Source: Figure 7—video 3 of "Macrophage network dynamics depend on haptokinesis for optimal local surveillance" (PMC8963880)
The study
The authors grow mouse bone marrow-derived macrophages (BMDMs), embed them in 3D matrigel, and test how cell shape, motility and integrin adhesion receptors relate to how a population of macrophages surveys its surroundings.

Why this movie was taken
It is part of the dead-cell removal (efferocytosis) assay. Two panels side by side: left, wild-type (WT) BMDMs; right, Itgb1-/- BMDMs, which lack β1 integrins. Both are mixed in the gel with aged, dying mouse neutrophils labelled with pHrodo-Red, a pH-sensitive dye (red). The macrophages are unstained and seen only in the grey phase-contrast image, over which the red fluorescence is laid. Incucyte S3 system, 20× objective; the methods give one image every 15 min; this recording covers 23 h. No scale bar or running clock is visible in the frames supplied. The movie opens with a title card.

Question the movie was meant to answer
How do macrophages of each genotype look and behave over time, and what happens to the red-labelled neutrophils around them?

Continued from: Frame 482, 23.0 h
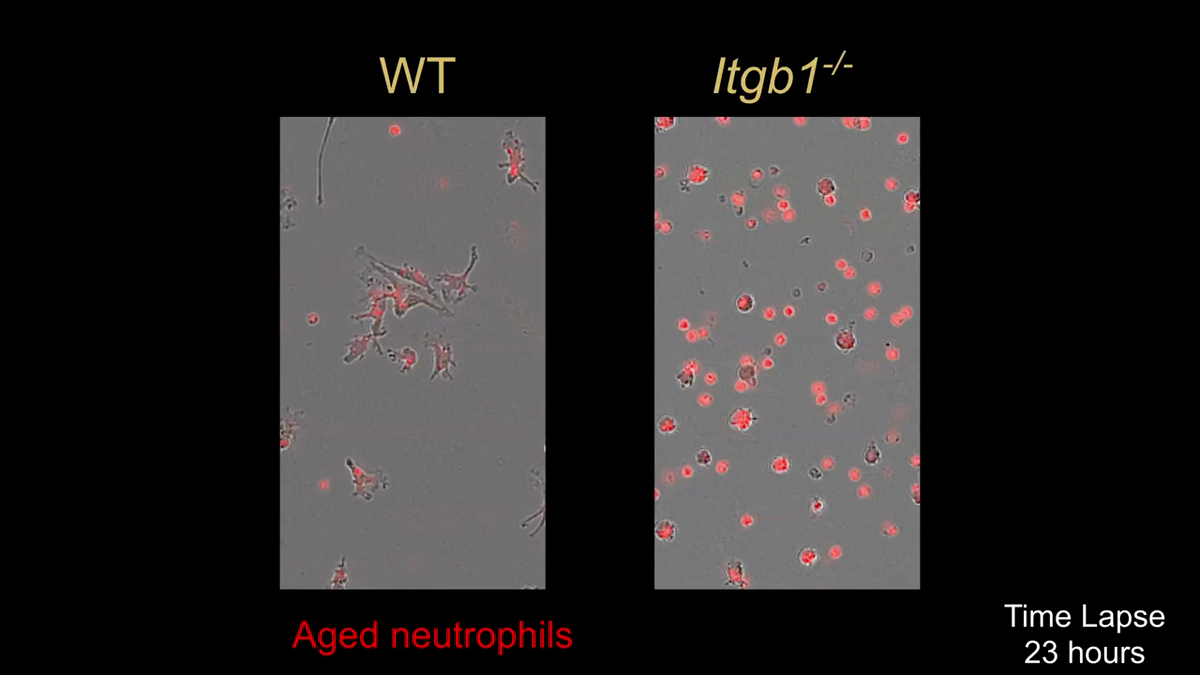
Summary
Macrophages must bring dying neutrophils within reach, engulf them and digest them in acidifying phagosomes. Wild-type cells do this by extending processes, probably anchored to the gel through β1 integrins, then pulling and re-extending. At first view they are already branched and touching prey, while most *Itgb1*-/- macrophages are compact; each field holds about 60 to 70 labelled bodies and a dozen or so macrophages. The first image is held until about 5.5 h by label and the last from about 18.6 h; between them one image every 15 min spans 23 h, so the labels 5.6, 10.1, 12.2 and 17.9 h mean about 0.5, 8.3, 12.0 and 21.8 h of recording. From 5.6 to 10.1 h by label, wild-type macrophages crawl, take corpses in succession and carry internal pHrodo signal. By 12.2 h most free neutrophils in their field are gone, and at the end only two or three remain. *Itgb1*-/- macrophages mostly stay local: several take prey they touch or can reach with short processes, one reels in a neutrophil cluster, and one slender cell feeds serially by creeping between neighbouring corpses. About half the labelled bodies (33 of 61 followed) stay in place to the end. The last still view says nothing about exhaustion.

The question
The movie answers the descriptive question clearly for these two fields. Wild-type macrophages are branched or elongated, travel and clear nearly all free neutrophils; *Itgb1*-/- macrophages are mostly rounded, move little and leave many uneaten. The 3.5, 12.2 and 23.0 h views show this best. The cause is answered only partly. Unmoved distant corpses support limited, adhesion-dependent search, and loaded knockout cells show that engulfment does not require β1 integrins; in human macrophages β2 integrins support efferocytosis (PMC13070255), so they could serve here. But one knockout macrophage stayed against neutrophils for most of the recording without visibly eating them, so slower capture or uptake could contribute. The study's other recordings fit: *Itgb1*-/- cells are also round without neutrophils, and one takes a nearby phosphatidylserine bead while others a few cell widths away stay put. Macrophage numbers here are only roughly matched, and one field per genotype shows no variation between cultures.

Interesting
1. Both genotypes touch some neutrophils and leave them. In wild type such refusals can be temporary: one neutrophil in a trio was swallowed only after many hours of repeated contact, and another nearly three hours after a process withdrew from it. "Eat-me" display may have been rising, or early tethering failed. Repeat contact is certain; the cause is not. Annexin V imaging every minute or so, with contact times scored, would test this.

2. Wild-type cells often carry faint, spread pHrodo (12.2 h), whereas many fed knockout cells end round, larger than the starting macrophages and brightly packed (23.0 h). Total displayed signal fell by about half or more in the wild-type field and rose by roughly a fifth in the knockout field, although corpses were being eaten in both. Spreading might aid cargo dispersal or digestion, but thinner cells, focus, cells leaving the field and different meal times could also explain it. My confidence is low to moderate. Confocal volumes, a pH-insensitive corpse label and lysosomal markers, timed from each uptake, would separate these.

3. Loaded wild-type macrophages form a touching group near the end, with no visible corpse at its centre. They may attract or hold one another, or meet by chance. The contact is clear, its meaning uncertain. Tracking several fields against simulated random encounters, with and without neutrophils, would test it.

